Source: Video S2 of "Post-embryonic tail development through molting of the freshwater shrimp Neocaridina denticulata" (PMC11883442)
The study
The authors follow the tail of young Neocaridina denticulata (also called Neocaridina davidi) after hatching, using electron microscopy, sections, fluorescent staining and live imaging, to learn how its shape develops. A shrimp tail comprises a telson (the central piece) and four uropods (the side pieces); the telson carries bristles called setae.

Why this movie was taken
It is part of the basic description of the first larval stage (1st instar). It covers the late part of that stage; Video S1 shows the same animal earlier. One hatchling, with no genetic modification or experimental treatment described, is in one well of a 96-well plate (about 300 µL water), recorded as a time-lapse on a Keyence BZ-X710 microscope. The image is a single grayscale panel without fluorescent markers; the round border is the well. No clock or scale bar is visible in the supplied frames, and the frame interval is not stated. Many frames in the file are repeats.

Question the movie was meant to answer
What happens to the animal and to the shape of its tail during this period, and how quickly?

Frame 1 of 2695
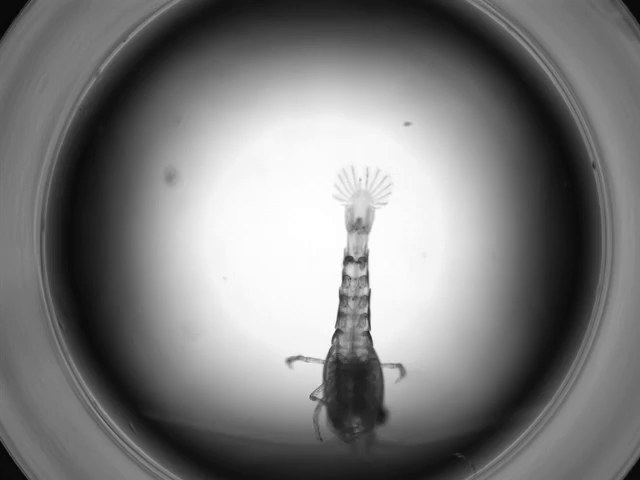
A newly hatched *Neocaridina* is a miniature shrimp still finishing its body plan. Its dense cephalothorax holds the gut and probably remaining yolk, which can feed a hatchling before it forages. Walking legs extend to the sides, and the segmented pleon carries paired pleopods, visible as repeated dark outlines. The sixth pleonal segment leads to the tail.

The cuticle is secreted by the epidermis beneath it and, once hardened, can grow little, so arthropods change external shape mainly at moults. Before a moult, the epidermis detaches from the old cuticle (apolysis) and secretes a new, folded one. The animal then splits the old cuticle, pulls out and expands by taking up water. New structures can therefore be built out of sight and revealed abruptly. The movie can test whether the tail reshapes gradually or in such a step.

At present the hatchling is in its first-instar form: a single paddle-like telson, rounded and fringed with a fan of setae, with no free uropods beside it. Darker strips along both sides of the telson base may be uropods developing under the cuticle, though tissue folds or muscle could look similar. The body appears intact, with no shed cuticle; one frame cannot show how close a moult is.

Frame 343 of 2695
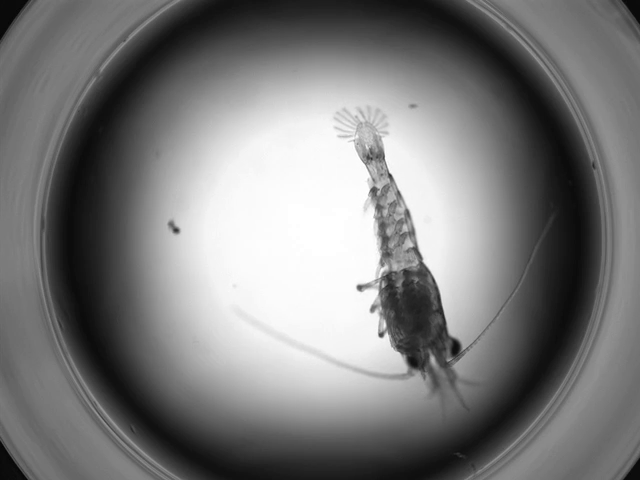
The hatchling changes posture while its tail keeps the first-instar form, but new tissue already shows through the cuticle. Early in the interval it shifts tailward and turns, with walking legs extending and folding as if stepping. It then rolls partly onto one side, bringing the pleopods into oblique view, and holds nearly the same pose with only slow drift. Such quietness could precede a moult, but it could also be rest.

With the head in view, dark pigmented eyes and long antennae show how advanced the front of the body is. *Neocaridina* is known to hatch late, having passed most larval stages inside the egg, so the tail fan lags behind the head, legs and pleopods.

The telson keeps its paddle outline and setal fan, with no free uropods and no shed cuticle. Inside it, a darker lobe on each side is set off from the central piece by a narrow bright slit. The pair is symmetrical and keeps its place as the animal turns, which fits uropod primordia better than chance folds, although muscle is not excluded. In the companion video of an earlier part of this stage, clear views mostly show uniform flanks, and similar slits appear only near its end. The epidermis is therefore probably remodelling inside an unchanged outline.

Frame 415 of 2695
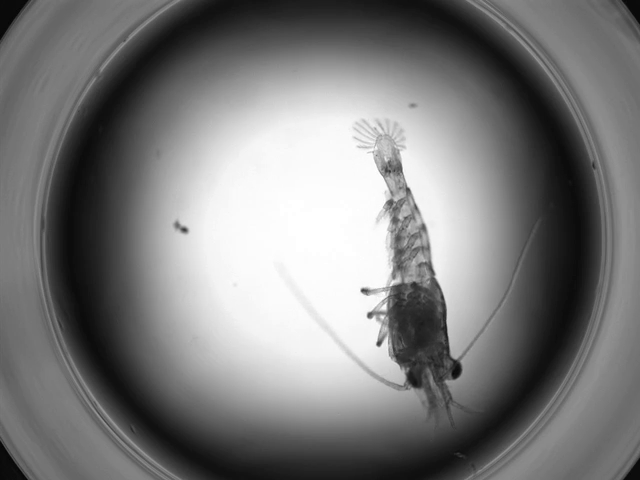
The hatchling stays almost motionless for most of this interval, then in the last part shifts its whole body a little headward while one long antenna swings back toward the tail. The other antenna hardly changes its angle, so the swing is probably that antenna's own movement rather than the body turning. Muscle action is the likely cause of the shift too, because the tail moves along with the head and the body keeps about the same length. The pleopods and walking legs are also seen at a slightly different angle, which suggests a small roll.

The cephalothorax now shows a clearer margin around its dark interior and at its rear edge. In decapods, ecdysis usually begins when the old cuticle opens between the carapace and the pleon, so this could be the carapace starting to lift. The roll could produce the same look, and no split or empty cuticle is visible.

The telson is still one paddle with its setal fan and no free uropods. The movement therefore came without any change in outer tail form, consistent with a hidden build-up, though not proof of it.

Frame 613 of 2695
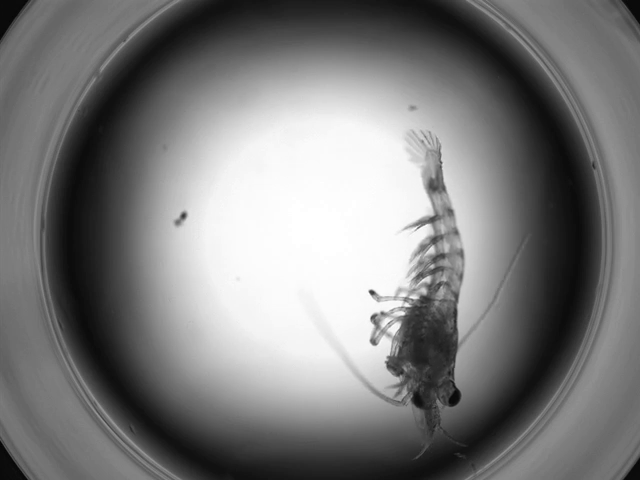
The hatchling rolls further onto its side, then holds that posture, with no sign yet that ecdysis has begun. The roll comes early in the interval, along with a small headward shift. It brings the pleopods into profile as a row of separate limbs along the underside and exposes more of the walking legs. The pleon now follows a gentle curve. Afterwards the limbs and body barely move, so the animal is probably resting or in a quiet premoult phase; stillness alone cannot separate the two.

The carapace and pleon still meet without a visible gap, and no old cuticle is peeling away. The clearer carapace margin noted earlier is therefore better explained by the roll than by lifting.

The telson looks narrower because it is now seen obliquely, with its setae overlapping, so this is not evidence of remodelling. No free uropods have appeared, and any tail-fan growth remains enclosed by the first-instar cuticle.

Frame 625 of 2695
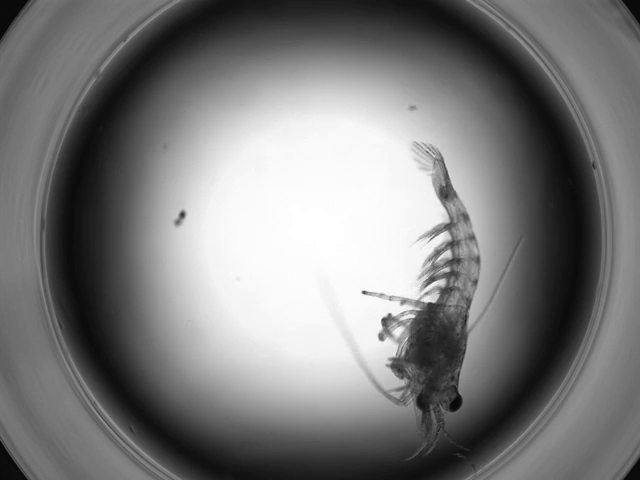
The hatchling ends its quiet spell by flexing its pleon, perhaps as the first movements of ecdysis. The tail is drawn toward the head while the eyes stay nearly in place, so the body shortens by bending rather than swimming. The pleon first kinks where it meets the carapace, then bows further along its back, with the telson angled toward the underside. Pleonal muscles probably drive this. Last, one rear walking leg, previously bent at its tip, straightens outward.

The rear carapace edge is now a sharp line across the body, with a small step at the back where it meets the pleon. This is the joint that usually opens in a decapod moult, and flexing there could strain the old cuticle. Bending alone could also expose that edge, and no split or emerging body is visible.

The telson is still a narrow, obliquely seen paddle with its setal fan and no free uropods, so posture has changed before tail form.

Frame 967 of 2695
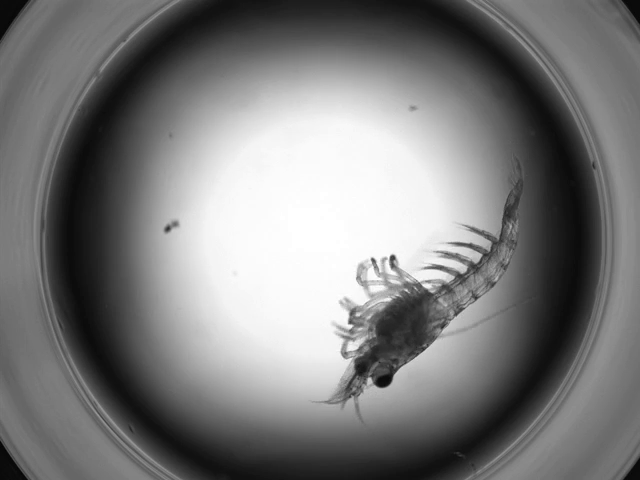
The hatchling rolls almost fully onto its side and keeps repositioning, but ecdysis still does not visibly follow. The extended rear walking leg soon folds back among the others, stretches out once more part-way through, and folds again. Around that second stretch the pleon straightens and the pleopods spread outward as separate limbs. Later the whole body pivots, the head swinging farther than the tail, and the pleon bends toward its underside again. Pleonal flexor and extensor muscles, with some pushing by the limbs, could account for this.

The earlier bend relaxed without any visible opening of the cuticle, so reading it as the first movements of ecdysis is now weaker. Repeated bending could still help loosen a premoult cuticle, but ordinary posture adjustment explains it equally well. The carapace and pleon remain joined along the back.

The telson is now nearly edge-on, with its setae collapsed into a narrow tuft. Its thinness reflects the roll, and this view cannot reveal its outline or any uropods forming within it.

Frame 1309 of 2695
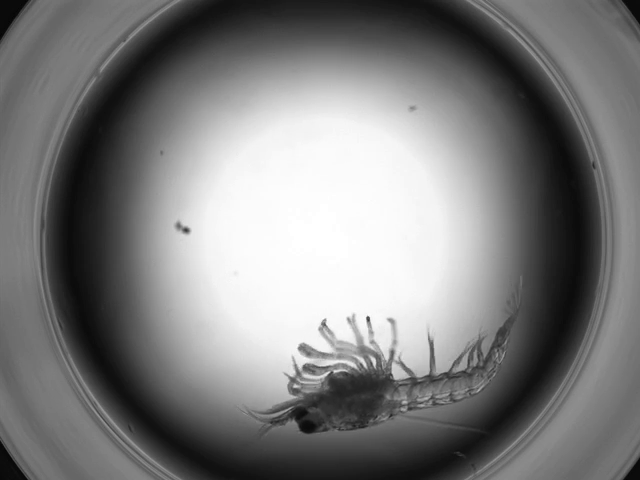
The hatchling swings into side view while its limbs move increasingly independently, but it has not begun to leave its cuticle. The body pivots mostly early in the interval, then turns more slowly. The front pleon straightens while its rear still curves toward the underside. The walking legs extend and separate, and the pleopods shift from a neat row to uneven angles, with the rear ones bunching and then leaning tailward. Each limb's own muscles probably drive this, as a beat, stretching or premoult loosening; the frames cannot tell which. Continued limb movement argues against simple rest.

The dark cephalothoracic mass, probably gut and any remaining yolk, now lies nearer the leg bases, leaving a paler zone along the back. Carapace lifting could contribute, but the roll explains it as well, and no gap opens at the pleon.

The telson remains narrow and nearly edge-on, its setae now slightly more separated. No free uropods are visible, so tail form still shows no detectable change.

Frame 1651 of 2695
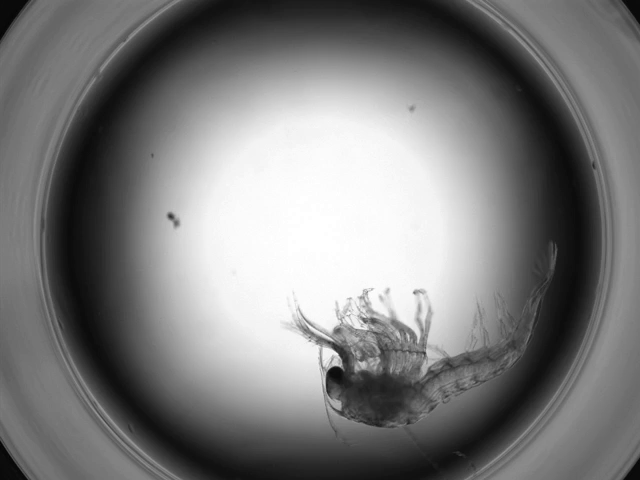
The hatchling has very probably begun ecdysis, drawing its head and thorax out of the old cuticle. It first rolls, straightens its pleon and holds nearly still. In the second half of the interval the cephalothorax arches strongly along its back, and the dark body mass moves away from the limbs. Clear, apparently empty sleeves remain at the outer legs and mouthparts. Closely packed strands now run from the body to a sharp line across the leg bases, probably new legs sliding out through the old exoskeleton. Posture alone could not easily create these empty tips or this widening separation.

In other decapods the carapace separates at its rear edge and tips forward, leaving a gape through which the animal escapes (PMC6450865). The arching back fits that route. By the end a thin sheet stands clear of the head, attached near the antennal bases with its other edge free, probably the old carapace swinging open.

The pleon still lies inside its old cuticle, but it is withdrawing too. The pleopods, dark and solid at the start, fade to pale, mostly hollow sleeves as the thorax arches, while dark limb bases gather along the underside. The narrow, obliquely seen telson keeps its setae and shows no free uropods, so no new tail form is revealed yet.

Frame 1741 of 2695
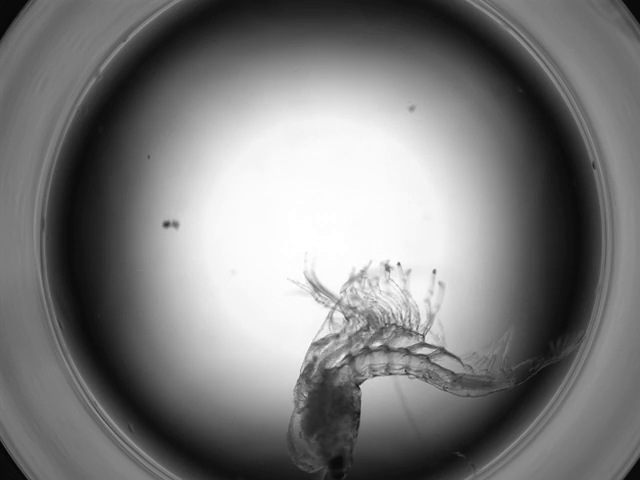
The hatchling is now clearly in ecdysis, and most of its front body leaves the old exoskeleton in one continuous pull. The head moves away from the old antennal bases first, stretching dark strands that are probably new antennae or their stalks. The cephalothorax then swings back, away from the old limbs. The walking legs slide past the sharp line at the old leg bases, leaving pale, hollow sleeves, and then fold along the body. Because these new legs are still soft, they can squeeze through narrow openings.

The pleon follows. It slides headward as it arches, and slender limbs, probably new pleopods, lie back along its underside while the old ones stay behind as faint outlines. Arching and pleonal muscle contraction, helped by body fluid pressure, probably drive this.

The rear body now tapers inside a thin, mostly empty tail cuticle that keeps the old setae. The new tail is probably being withdrawn, but no free uropods are visible yet. The exit advances steadily rather than in one jerk, yet it is short beside the long spell of rolling, flexing and limb movement before it, which supports a stepwise change.

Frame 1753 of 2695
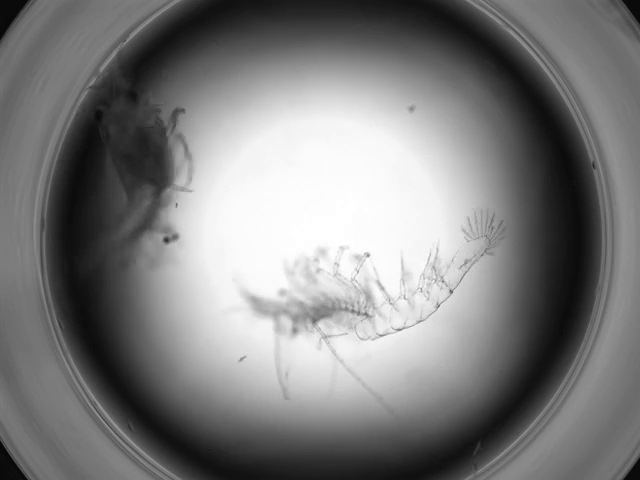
The hatchling has completed ecdysis and left its first-instar exoskeleton behind as an almost whole, empty shell. It first slides a little further headward, and the new pleopods pull apart beneath the straightening pleon. By the next distinct view it is free and across the well, its dark cephalothorax near the wall, and it then stays there. The final release is therefore very fast compared with the long build-up. A pleonal flick, as in a shrimp's escape response, probably freed the tail and shifted the shell, but the stroke itself is not captured.

The shed cuticle keeps transparent pleonal segments, hollow leg and pleopod sleeves and antennal linings. The rounded front rim of its pleon looks free along the back, consistent with exit between carapace and pleon.

The single telson with its setal fan now belongs to the shell, which shows no free uropods. The animal's new tail is too blurred to read, so the new form is released but not yet demonstrated.

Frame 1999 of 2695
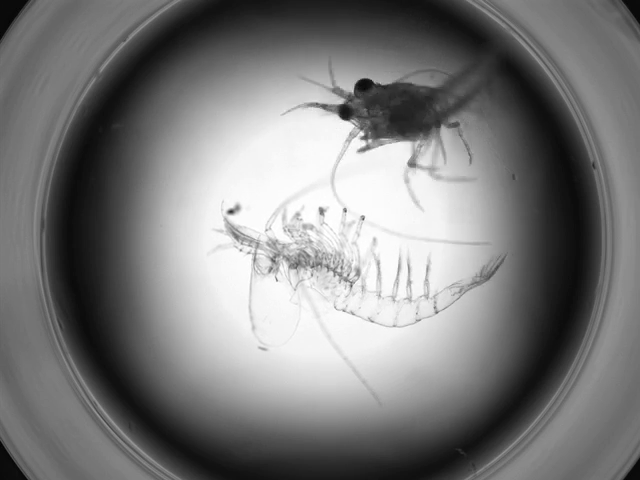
The newly moulted shrimp is already mobile and supports itself on its new limbs. It travels along the wall, then flexes its pleon and turns its head to the wall, its tail end passing over the tail of the shell. After that it holds its back uppermost with walking legs spread for much of the interval, moving mainly its antennae. Near the end it pivots and then turns its head away from the wall. In soft-bodied crustaceans, internal fluid pressure can support limbs before new cuticle hardens, which probably helps here.

The shell shows the exit route more clearly: a thin, rounded flap hangs open on its back side, probably the old carapace hinged near the head. This strengthens the case for escape between carapace and pleon. The shell's tail swings just as the shrimp turns over it, so contact or its wake probably moved it.

The new tail end flares beyond the narrow rear pleon. While the animal holds still, a pale, rounded blade projects on one side of a darker central group tipped with fine setae. That is the first view in which a uropod appears to stand free beside the telson. Later the tail spreads into a broad fan with lengthwise edges. Low contrast near the wall prevents counting the blades. The shell keeps the old setose telson.

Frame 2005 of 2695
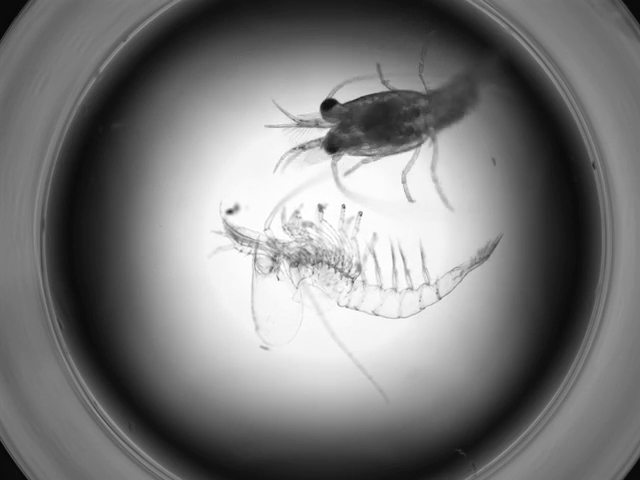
The freshly moulted shrimp rights itself, which shows that it can already coordinate its new limbs and body. It rolls from a tilted pose until its back faces the viewer, with an eye on each side and walking legs spread to both sides of the carapace. In other decapods, statocysts at the antennule bases sense tilt and trigger leg and pleon movements that restore posture; a similar reflex probably acts here, although simple repositioning is possible.

The new carapace has a smooth, continuous outline, with the dark gut and probably remaining yolk near its midline. Pale blades fringed with setae, probably the antennal scales, lie beside the antennal bases, so these fine cuticular structures are already extended.

The shell's pleon and old telson swing slightly while its front stays put, probably pushed by water the shrimp displaced. The new tail remains out of focus near the wall, so free uropods are still unconfirmed.

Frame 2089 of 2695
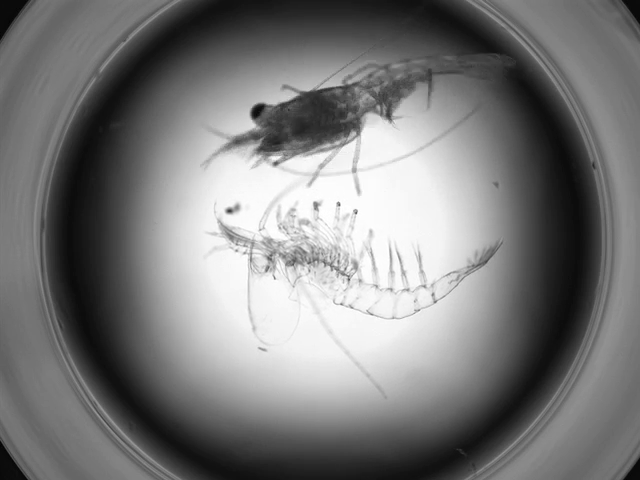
The freshly moulted shrimp keeps adjusting posture and now brings most of its new pleon into view. With its back uppermost, it first straightens the pleon behind the carapace, revealing regular segments, while its antennules repeatedly spread and close, perhaps sampling the water. It holds this pose mid-interval, then rolls briefly onto its side with the pleon bowed, rights itself at once, and finally rolls onto its side again. The last roll exposes one eye and the new pleopods, some bunched and a rear one hanging separately. Pleonal muscles and pushing legs probably drive this, so the new cuticle already supports coordinated movement, although probably not fully hardened. The quick recovery from the first roll adds to the evidence that righting works.

The tail is the most informative part. In back view it widens behind the narrow rear pleon, and in side view it forms a long, pale end with lengthwise lines. Partly overlapping uropods and telson would explain both views, strengthening the case for a fan, but blurring near the wall still prevents counting blades.

The shell's old setae separate slightly as it shifts, a passive change of viewing angle.

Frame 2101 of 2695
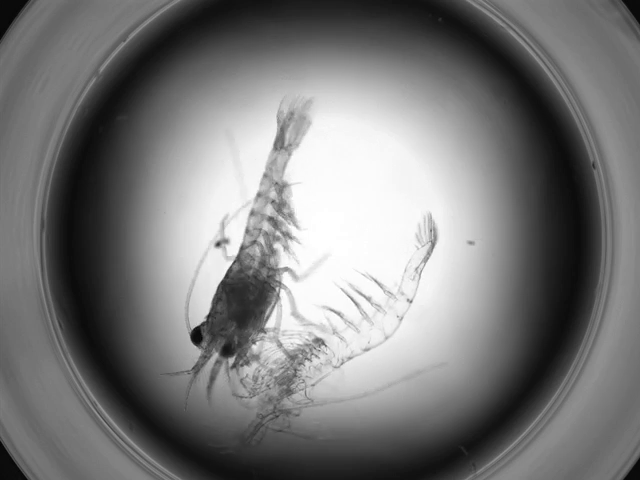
The freshly moulted shrimp leaves the wall and travels head-first into its shed shell, bringing its new tail fan clearly into view. It first turns with its pleon almost straight and its pleopods spread apart, then slides past the shell's front end, which is pushed away as the empty tail swings round. Pleopod strokes and walking legs probably drive this, and the final frames are nearly still. Crustaceans often eat their exuviae, but contact alone does not show feeding here.

Behind a narrow joint at the rear of the pleon, the new tail now spreads into several long, overlapping, setae-fringed blades, with lengthwise edges separating them. The shell nearby keeps its single first-instar telson. Free uropods beside the telson are the best explanation, though overlap still prevents a full count. The fan was probably built folded beneath the old cuticle and expanded after release, so this comparison strongly supports an abrupt, moult-linked change rather than gradual reshaping.

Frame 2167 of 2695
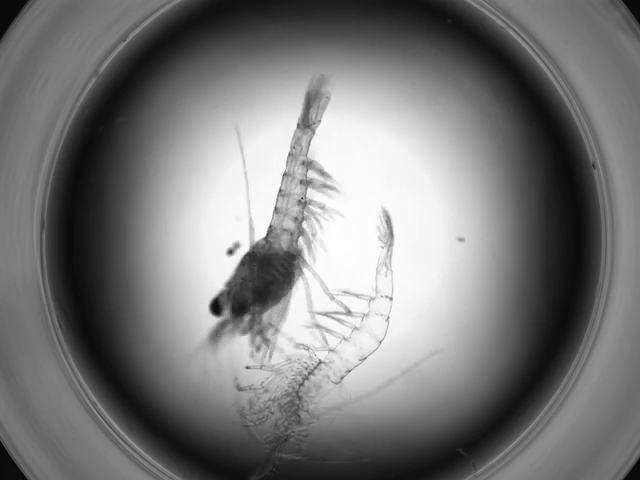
The moulted shrimp settles over its shed exoskeleton with its new limbs already working independently, and its fan shows a free side blade. It first rolls back uppermost, tucking the pleopods beneath the pleon, and holds its trunk almost still for most of the interval while the antennae sweep tailward and keep shifting. One rear walking leg extends onto the shell's old pleopods, and a leg on the other side reaches out to a small particle, later left behind. These legs may be bracing the body or probing, since crustacean legs carry touch and chemical sensors. The shell's pleon bends closer, probably pushed by the limbs; it loses no obvious material, so feeding remains unproven.

Early in this pose, with the tail seen from its back, a rounded blade on the side away from the shell stands apart from the setae-fringed central blades, a cleft running toward its base. A uropod beside the telson explains this best. The tail later blurs.

Near the end, the shrimp rolls onto its side and the pleopods reappear spread apart, probably from the roll plus their own muscle action. The tail then looks slim with lengthwise edges. A flat, overlapping fan fits both views, so this is a change of view, not further reshaping.

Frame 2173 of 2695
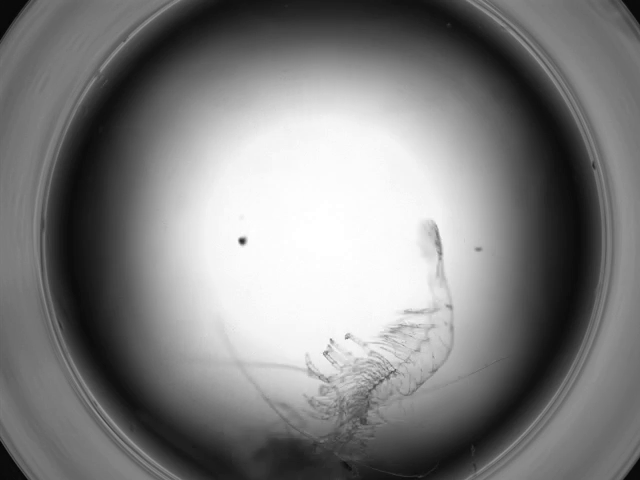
The moulted shrimp leaves its position over the shed exoskeleton and moves to the well wall beside the shell's head end. Two long, curved antennae, probably its own, reach back from the dark, blurred body there. The move falls between two neighbouring distinct views, after which the scene is nearly still, so the route and stroke are not captured. The shrimp ends up on the side its head was facing, which fits forward swimming by the pleopods or walking better than a single backward tail flick, although an uncaptured turn is possible.

The shell is displaced and rolled, probably by contact or the shrimp's wake. Its hollow leg sleeves now stand apart, more of its pleopod sleeves are visible, and its old telson shows more of its broad face: still one paddle, with no free uropods. The shell has lost no obvious material, so feeding remains unproven. The shrimp's new tail fan is out of sight, so this interval adds nothing about its form.

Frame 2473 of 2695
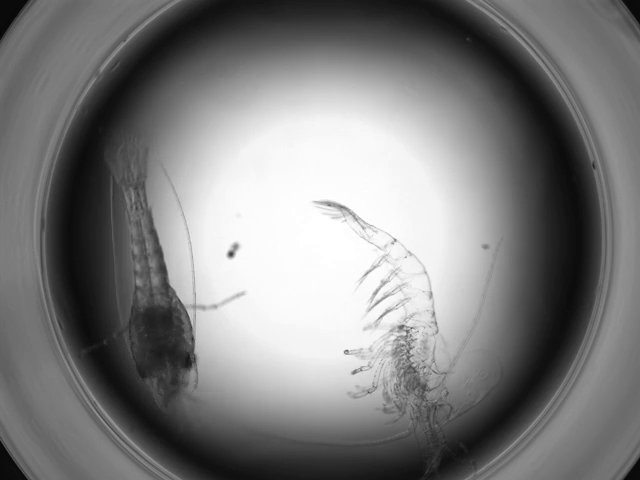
The moulted shrimp turns from its side to back-up and settles on its new legs, showing that its tail is now a flat fan. At first it lies near the shell's head in side view, pleopods in a row and tail a thin, pointed blade. It then reorients away from the shell, and the same tail widens behind the narrow sixth segment into several long, setae-fringed blades. That matches uropods stacked beside the telson and seen edge-on, then from above. Overlap and blur still prevent a full count.

Later it shifts more slowly toward the wall and nearly stops, antennae swept back and walking legs out as probable props. The fan shows no clear further change, consistent with a form set at the moult. Such a fan broadens the surface available for tail-flick escapes.

Small dark spots on the carapace and rear pleon are probably chromatophores.

The shell, rolled early and then still, keeps its single setose telson. The shrimp leaves it apparently uneaten, so feeding looks less likely here.

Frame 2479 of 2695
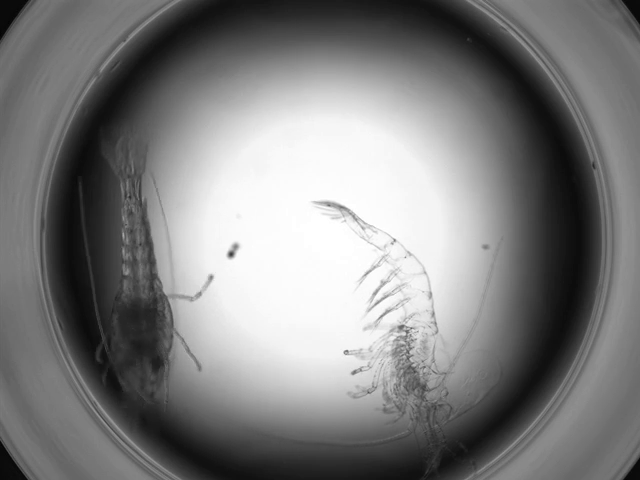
The moulted shrimp makes a small postural adjustment against the well wall, probably by stepping rather than swimming. At first its body shifts and pivots toward the wall while the two outstretched walking legs, one on each side, keep their tips almost in place. This supports the earlier reading of these legs as props, with muscles moving the trunk over fixed contacts. By the next distinct view, the leg nearer the shell has bent and drawn in its tip, a second leg on that side reaches obliquely headward, and the wall-side legs lie closer to the head. The shell and loose particle do not move, so there is little sign of a strong pleopod stroke or tail flick.

The antennae change angle but stay swept back, perhaps touching or sensing the wall. The near eye moves inward from the body outline, which suggests a slight roll.

The tail fan keeps its overlapping, setae-fringed blades and does not detectably reshape, so leg control changes here while the post-moult form persists.

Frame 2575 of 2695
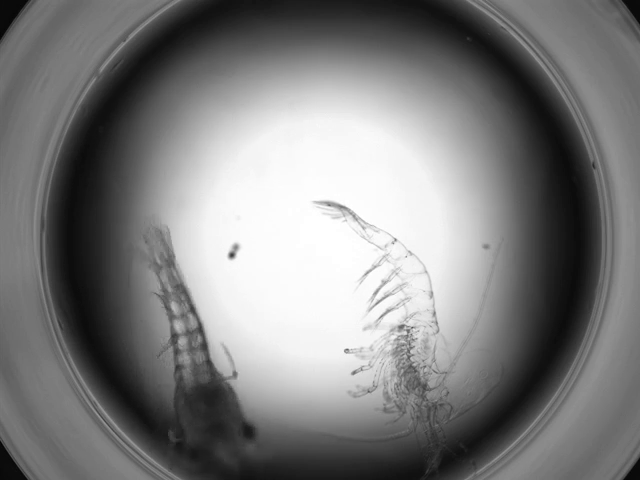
The moulted shrimp first braces and shifts its weight on its new legs, then moves off head-first along the wall. For most of the interval, the rear leg nearest the shell stays extended beside the particle and a wall-side leg reaches out to the wall. The trunk pivots gradually over these contacts, while the eye on the shell side moves beyond the body outline and back, consistent with slight rolling.

During this hold the tail fan is spread with its back toward the viewer. A rounded blade on the wall side is separated by a clear cleft from the broad, setae-fringed centre, and both arise behind the narrow sixth segment. This is best read as a uropod diverging from the telson, and it keeps its form throughout the hold.

The departure comes only at the very end and builds over successive views. The trunk advances headward, the propping leg bends beside the carapace, and pleopods protrude on the wall side of the pleon. Pleopod strokes, perhaps with a leg push, probably drove the move, although the roll could also expose these limbs. The shell and particle stay put, which argues against a violent tail flick. The fan blurs and looks narrower as the animal leaves; tilt or uropod muscles could explain this, so it points to posture, not renewed reshaping.

